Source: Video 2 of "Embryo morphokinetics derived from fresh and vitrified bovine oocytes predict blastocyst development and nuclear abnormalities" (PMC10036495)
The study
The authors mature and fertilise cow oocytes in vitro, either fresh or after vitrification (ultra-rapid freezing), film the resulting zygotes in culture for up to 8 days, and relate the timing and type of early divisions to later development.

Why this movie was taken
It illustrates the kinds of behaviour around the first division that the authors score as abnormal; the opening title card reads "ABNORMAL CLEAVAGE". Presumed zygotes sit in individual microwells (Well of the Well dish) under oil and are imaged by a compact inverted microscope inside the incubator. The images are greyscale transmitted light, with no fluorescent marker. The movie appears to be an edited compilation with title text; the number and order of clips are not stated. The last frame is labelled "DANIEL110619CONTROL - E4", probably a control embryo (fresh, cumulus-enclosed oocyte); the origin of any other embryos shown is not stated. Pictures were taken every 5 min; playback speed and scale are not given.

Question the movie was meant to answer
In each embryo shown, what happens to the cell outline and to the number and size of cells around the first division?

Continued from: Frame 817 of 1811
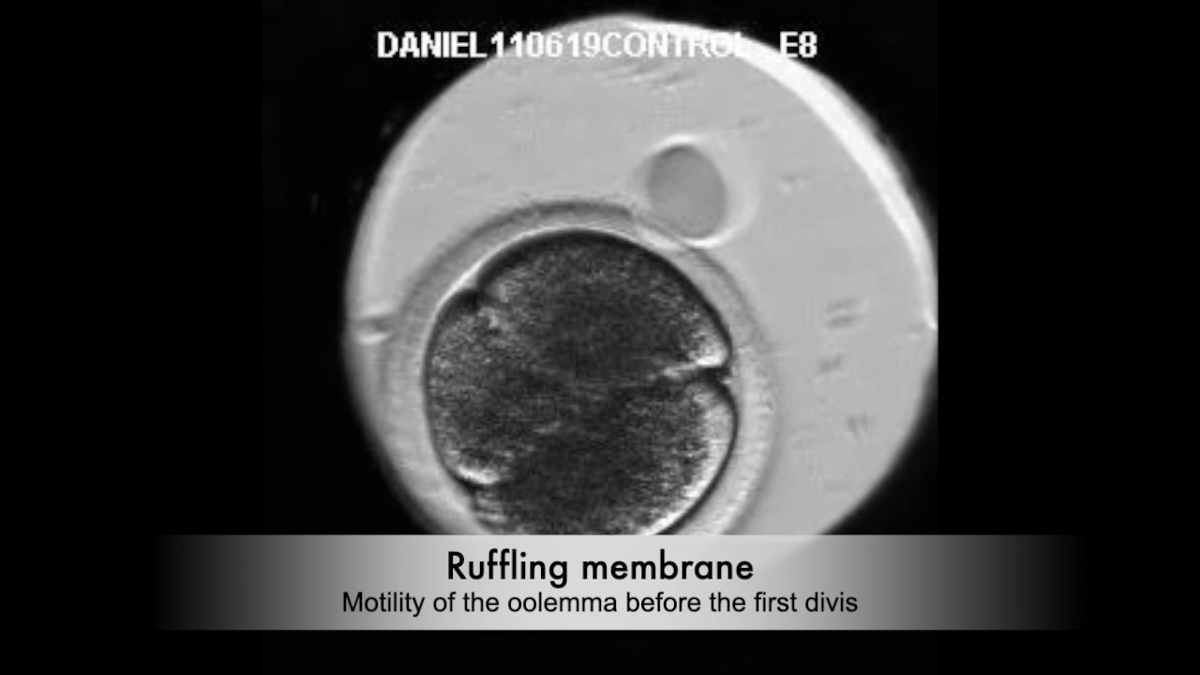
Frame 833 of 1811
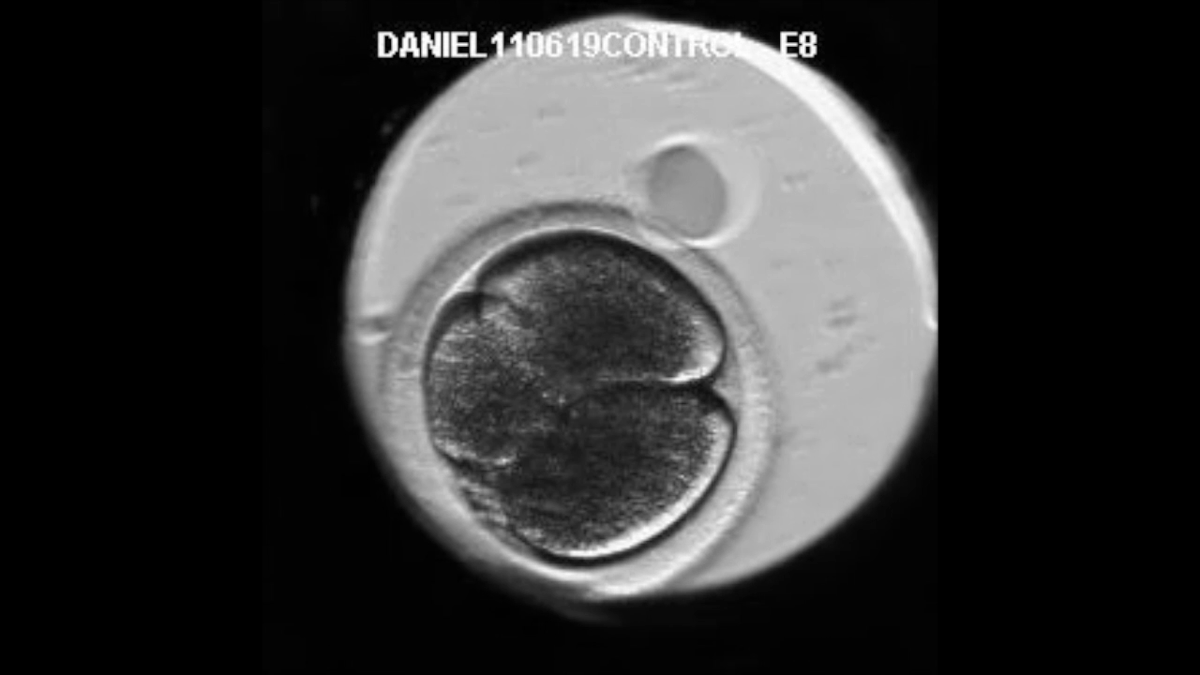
The zygote's furrows now complete a three-way cleavage, dividing the cytoplasm into two large blastomeres and a smaller one wedged between them. The cleft between the large cells advances from a notch at the rim to a continuous boundary reaching almost to the centre, close to where the other two clefts point. The large cells' shoulders round up beside it, as expected when contractile rings have ingressed and cortical tension reshapes the daughters.

The flank the caption had covered proves to be a smooth curve of one large cell, with no further deep cleft. This strengthens direct cleavage into three, and three furrows converging would suit a tripolar spindle, still unseen. The small cell's inner borders remain faint, so it may not be fully sealed off.

Small granular folds or vesicles lie at its cleft with the lower large cell. They could be fragments, polar-body remnants or lingering ruffles, and should not be counted as blastomeres.

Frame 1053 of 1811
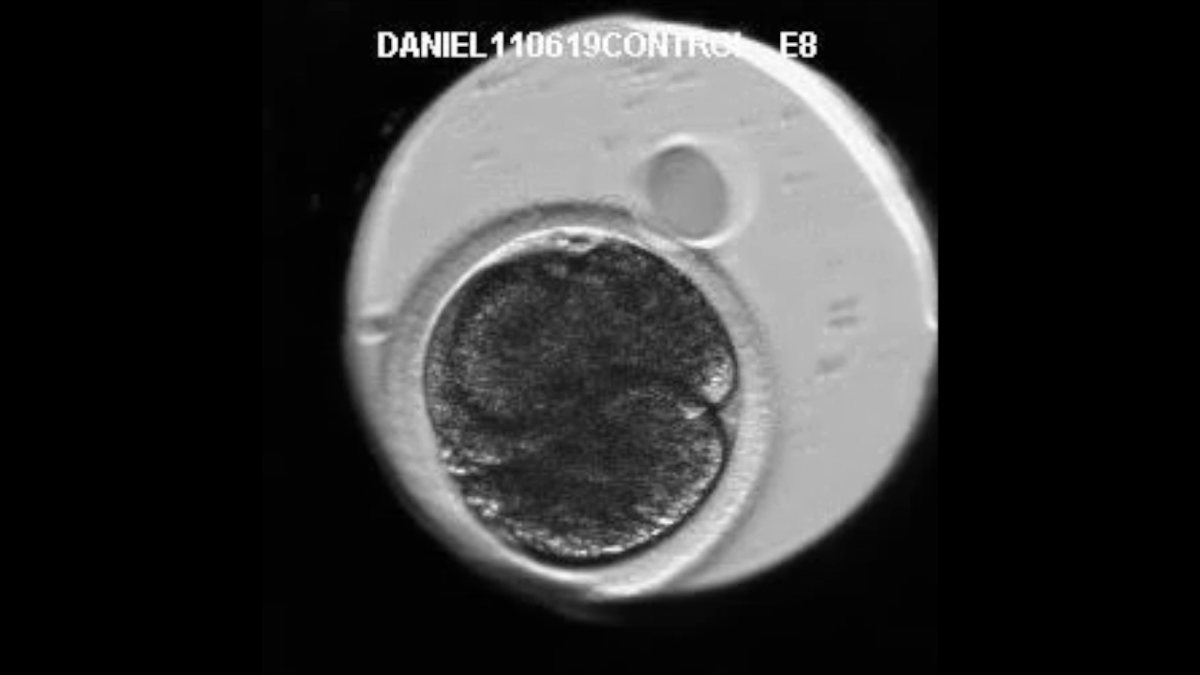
The three-lobed embryo compacts its outline after cleavage, then becomes active again without clearly gaining separate cells. First, the cleft between the smaller blastomere and the upper large one quickly vanishes from the rim, while a curved edge persists inside. The smaller cell has probably flattened over its neighbour as cortical tension fell after cytokinesis. Furrow regression and partial re-fusion could also erase that cleft, so the third cell's full separation, already doubtful, is less secure.

A quiet phase follows, probably interphase. Then the rim abruptly becomes pitted, the notch between the large cells turns irregular, and a pale line briefly crosses the upper cell. By the end that line has faded, leaving a shallow dent with small vesicle-like bodies at the upper rim. This may be a second mitosis with an attempted or hidden furrow, or renewed ruffling. The smoother outline therefore does not mean fewer cells, and neither division nor fusion can be confirmed through the dark lipid.

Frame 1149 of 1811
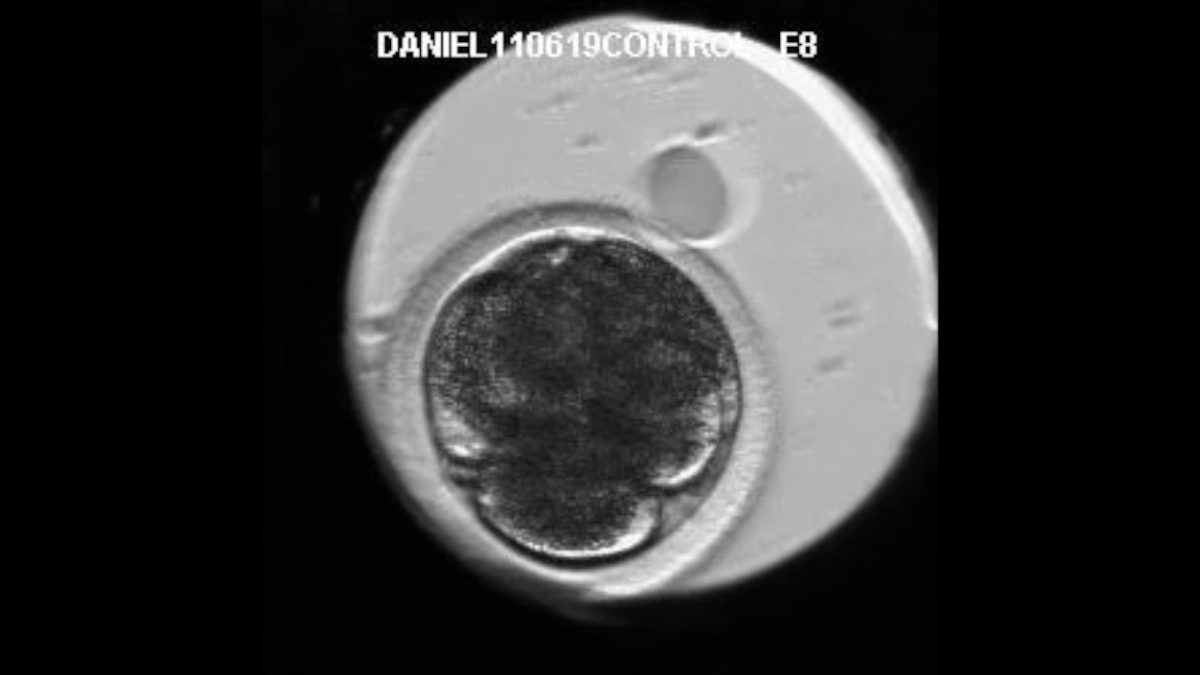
The embryo probably goes through another cleavage here, after a stretch of mild cortical unrest. For about half the interval the lobes keep their arrangement; the dent at the upper rim holds its depth while creeping along the rim, and a dark line runs inward from it just before the embryo reshapes. So lasting a dent is unlike the quick ruffles seen before the first division, and may be a groove between two daughters of the upper cell, though no complete boundary is visible.

Then the clefts on both flanks become irregular, and the mass abruptly reshapes: the lower large cell's visible part shrinks to a compact, rounded lobe, while a smooth new shoulder bulges above it, opening perivitelline space between them. The lobe then broadens and flattens, as expected when cortical tension relaxes after cytokinesis. The lower cell has probably divided, with one daughter now lying beside or under the upper mass, where a double contour suggests overlapping cells. Rotation of undivided blastomeres could also shift the cleft, so the cell count stays uncertain.

The old upper dent is lost as this happens, and a broader one opens for a short time on the neighbouring shoulder and fades. The upper cells are therefore repacking too, but these contours do not show whether they divide. A pale oval patch in the upper mass comes and goes at the same time; it may be an organelle-poor zone or a gap between cells.

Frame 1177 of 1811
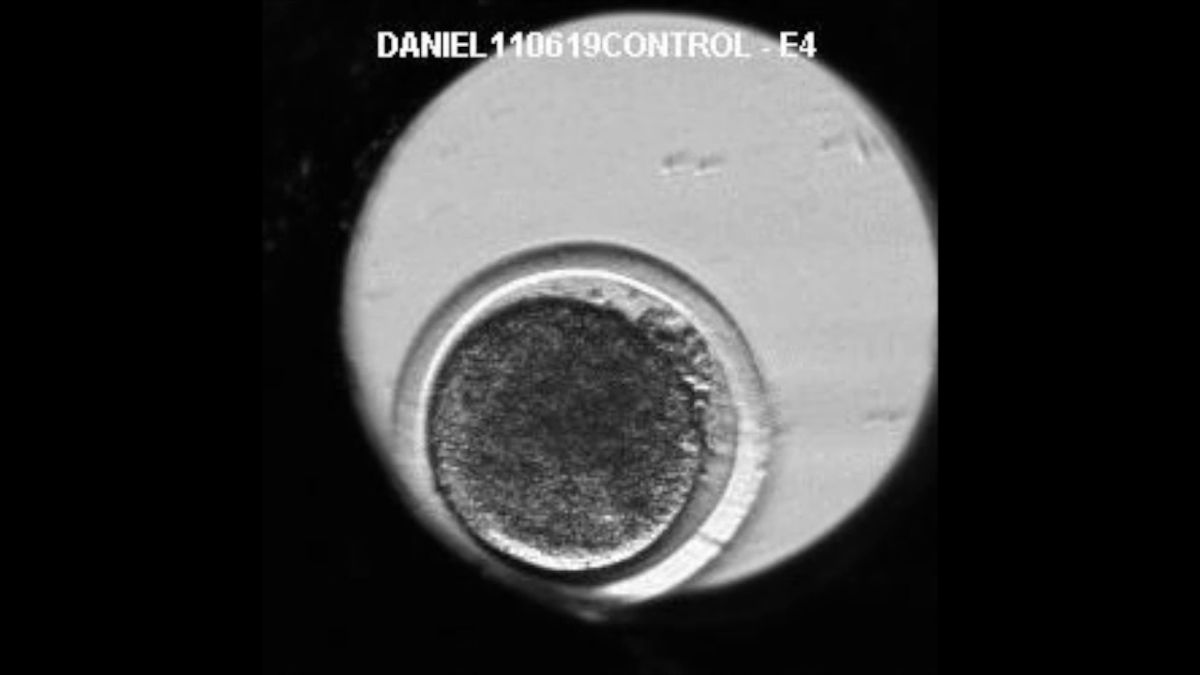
A third control embryo, E4, now replaces E8, and its presumed zygote is still one undivided cell but already has a disturbed surface on one flank. E8 showed no further change before the cut, so its final cell count stays unresolved.

E4's cortex looks smooth and evenly tense around most of the cell. On one side, though, the edge is scalloped, and a cluster of small vesicle-like bodies fills the widened perivitelline space. They stay clustered on that flank while their outlines shift slightly, so this may be live blebbing, in which membrane swells out where actomyosin cortex detaches or contracts unevenly. They could equally be fragments already shed, or polar-body remnants, since the start of the process was not seen.

These bodies are far too small to count as blastomeres, and no furrow crosses the cell. Whether they are drawn back in or persist will help separate ruffling from fragmentation. Lipid again hides the pronuclei and spindle.

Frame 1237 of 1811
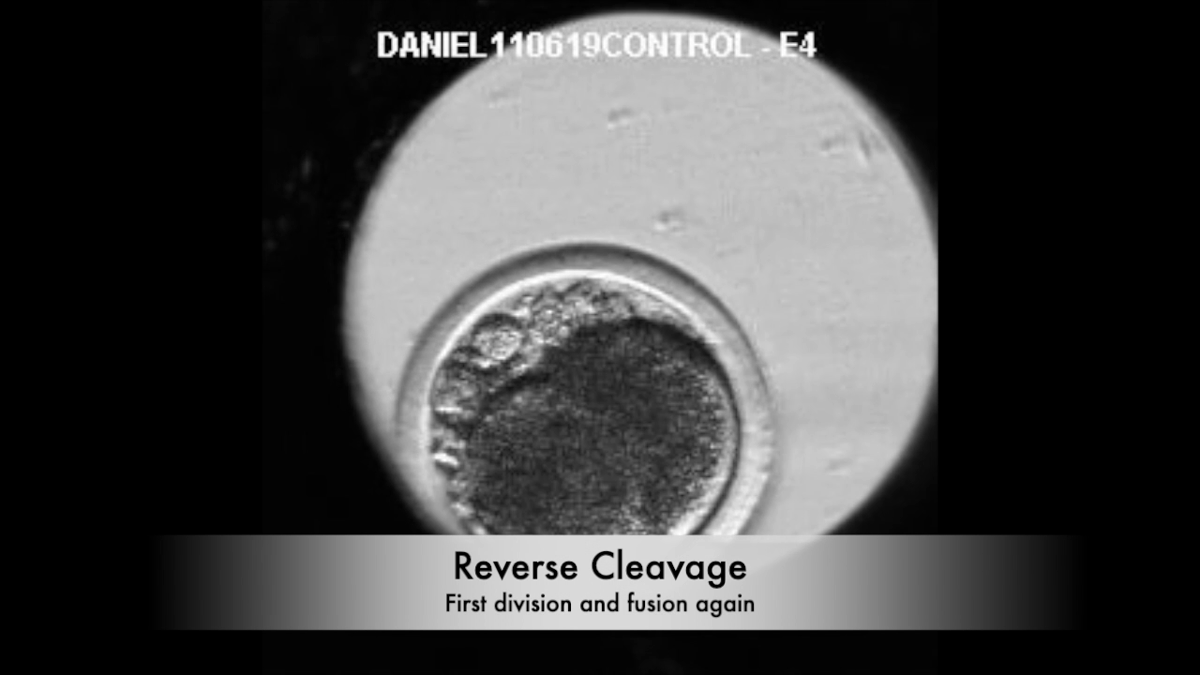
The zygote begins its first cleavage after a quiet stretch. It first stays round and undivided while the vesicle-like bodies cling to one flank. A single notch then opens almost opposite them, and the whole cell quickly distorts: pale, lipid-poor margins appear beside the deepening cleft while lipid gathers in a dark centre. By the end two broad lobes are visible, with a curved dark boundary entering from the vesicle-lined side. An actomyosin furrow probably started on one flank before the other, though its far end is now hidden by the caption, so complete separation is unproven.

The small bodies have persisted and shifted around the rim, probably because the embryo turned within the zona. One is now a distinct pale sphere. This favours shed fragments or polar-body remnants over ruffles that are drawn back in.

The authors call this reverse cleavage, division followed by fusion. Only the division side is visible so far; if the central spindle or midbody fails to stabilise the furrow, it could regress and leave one cell with two nuclei.

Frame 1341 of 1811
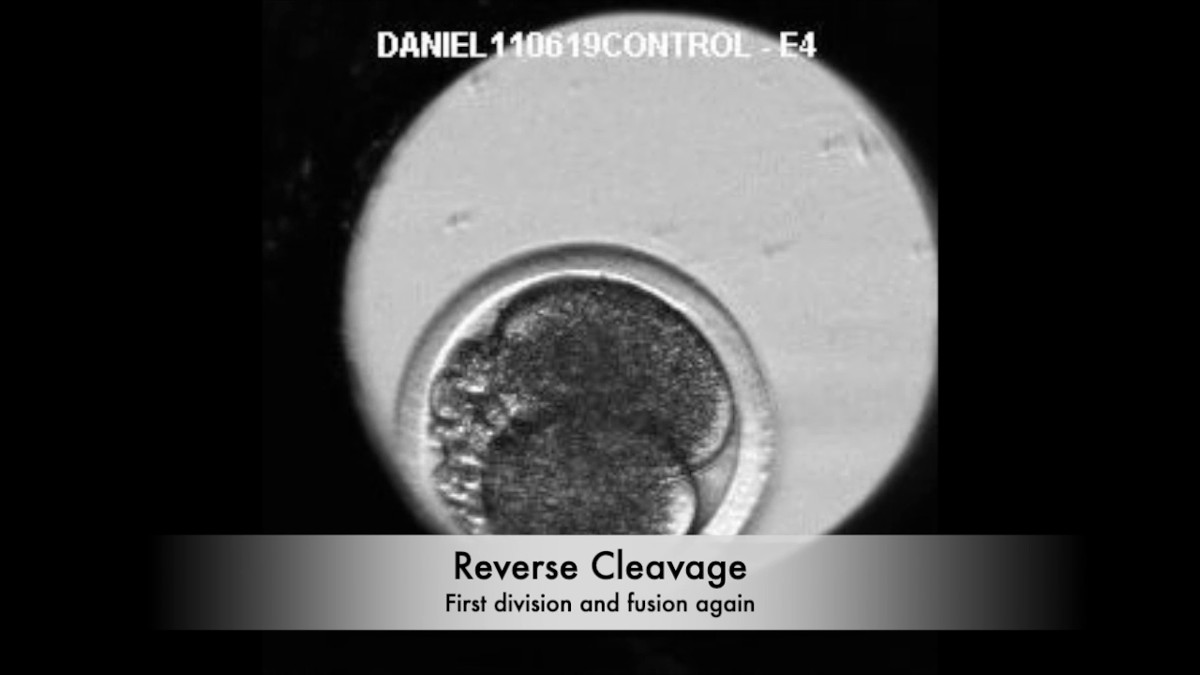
E4 completes what looks like division into two large blastomeres, with no fusion yet. The change is quickest at the start, when the upper lobe swells against the zona and clear, lipid-poor cytoplasm collects under its membrane and at the edge of the lower cell. The boundary between the cells is briefly hard to follow. It then sharpens into an arc across the embryo, and a cleft opens on the flank opposite the small bodies as both shoulders round up, probably because the furrow has sealed and cortical tension is evening out.

The upper cell also blebs while it divides. Its pale flank, smooth at first beside the older small bodies, breaks into streaks and rounded bulges, and bodies come to fill the cleft there. The pale material on that flank first increases by about half and then falls back, so some of the bulges are probably drawn in again or covered, while others may join the cluster as new fragments.

Dark lipid gradually refills the upper cell's clear zone, while a smaller clear cap remains in the lower cell. Mitotic and cortical forces probably pushed droplets and organelles inward, and they spread back as the cytoskeleton returned to its interphase arrangement. An embryo in the companion movie that reached blastocyst shows similar clear margins at its two-cell stage, so these caps are not in themselves a sign of failed cleavage.

A remaining cytoplasmic bridge, or a further cell under the caption, cannot be excluded; an unsealed bridge would be one route to later fusion.

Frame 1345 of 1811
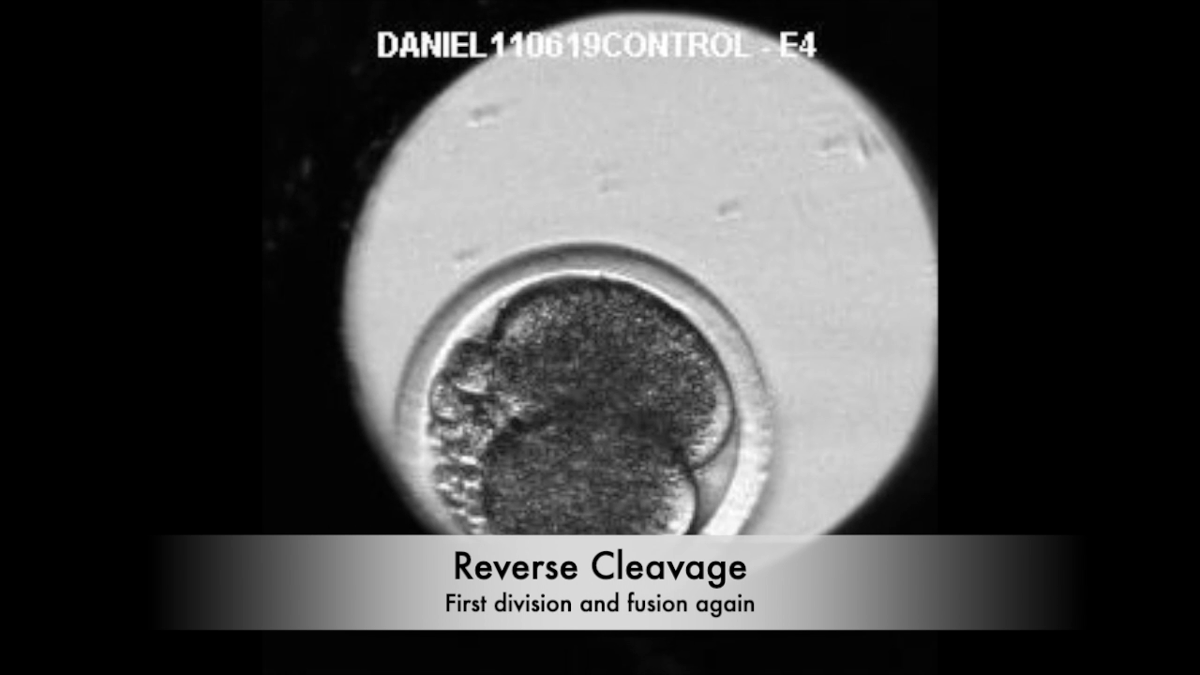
E4 holds as two blastomeres, with no sign yet of the fusion named in the caption. The curved boundary between the cells and the cleft opposite the small bodies keep their positions, and neither shoulder flattens, as would be expected if the furrow were regressing. Cortical tension is probably balanced at the cell contact after cytokinesis.

The lipid-rich grain looks slightly more even in both cells, and the clear cap in the lower cell persists. Droplets may still be spreading back, but a change this small is close to frame-to-frame flicker. The crowded bodies on the other flank also stay where they were, neither drawn back in nor visibly increasing.

So few frames show only that the division is briefly stable. They cannot show whether the midbody has sealed, and an open cytoplasmic bridge hidden by lipid could still let the cells rejoin.

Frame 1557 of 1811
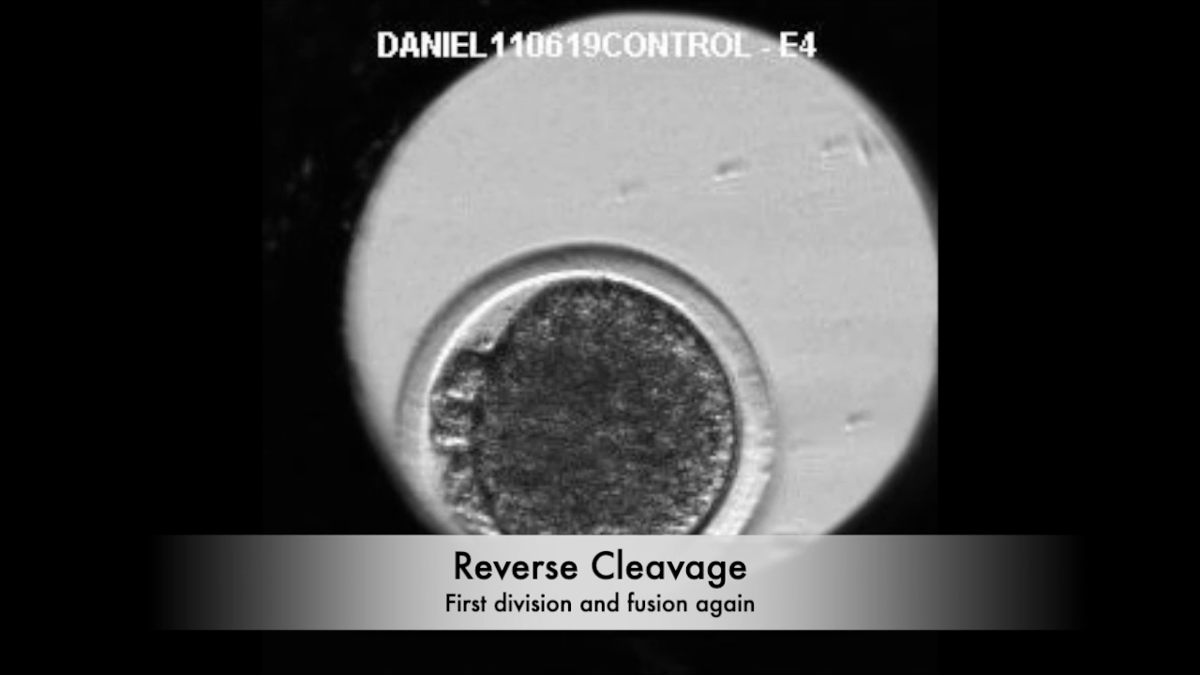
E4 now reverses its cleavage: after holding as two blastomeres for about four-fifths of the interval, it becomes one round, apparently undivided cell within a few frames. The preceding changes are slow. Lipid refills most of the lower cell's clear cap early on, leaving a thin pale rim, and the small bodies wedged in the cleft recede until their visible area has shrunk by about a third. The boundary between the cells dims near the bodies, sharpens again along its whole length, then breaks up and vanishes together with the flank cleft. The outline stays smooth to the end. Once the cytoplasm is continuous, cortical tension would pull it into a single rounded mass.

The bodies keep to the same flank, which argues against the embryo simply turning to hide the boundary. Late regression of a furrow whose midbody never sealed is a likely cause, though true membrane fusion between separate cells would look the same; other bovine time-lapse work also allows for either [PMC9604948]. Some bodies may have been drawn back into the cells before fusion, or only pressed out of view, but the rest remain as probable fragments.

If both daughter nuclei formed, the cell is now probably binucleate, with doubled chromosomes and extra centrosomes that could make its next spindle multipolar. Lipid hides the nuclei, so this is unproven.

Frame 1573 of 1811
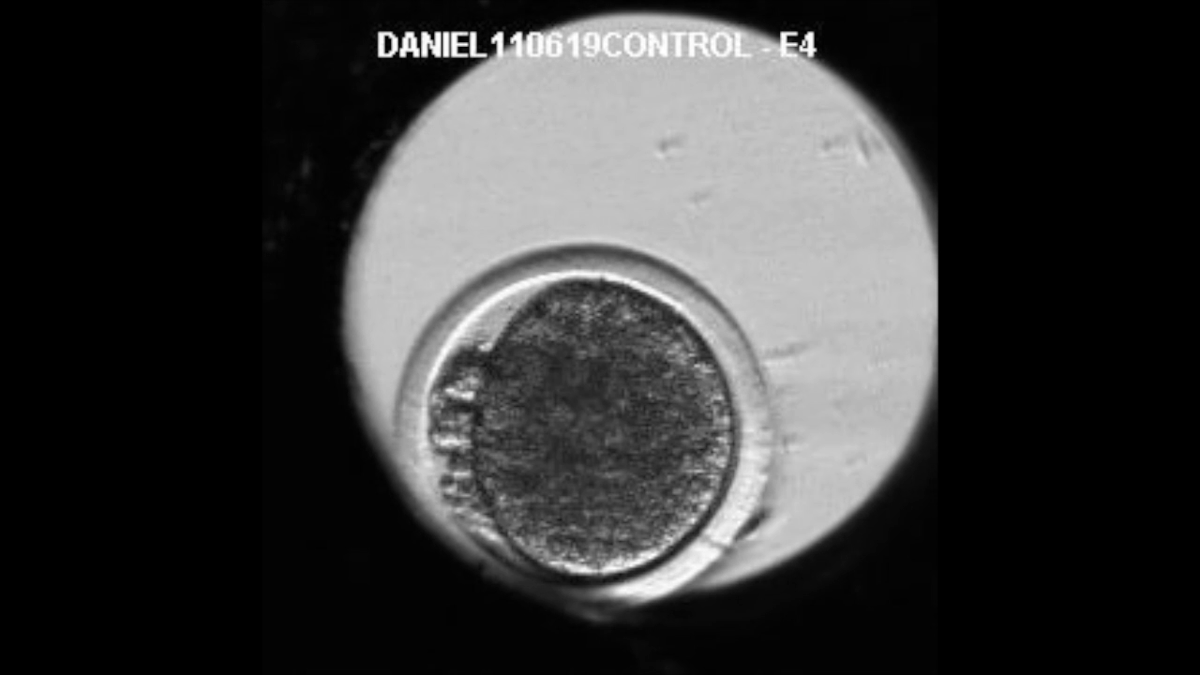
E4 stays fused: the re-formed single cell holds one smooth outline, with no cleft reopening and no new furrow. The fading caption now uncovers the remaining flank, which proves to be an unbroken curve with no extra blastomere or residual notch. That removes the earlier doubt about a further cell hidden there and makes it more likely that the furrow regressed around its whole circumference, although a boundary lying flat in the focal plane could still be masked by lipid.

The stable rounding suggests that cortical tension is even again and that the cell is probably in interphase, possibly with two nuclei. A thin, paler rim remains along the uncovered edge, where organelles may be sparser or the cell thinner. The small bodies stay wedged between the cell and the zona without merging into it, so the cell has re-fused its blastomeres but has not visibly reabsorbed these probable fragments.

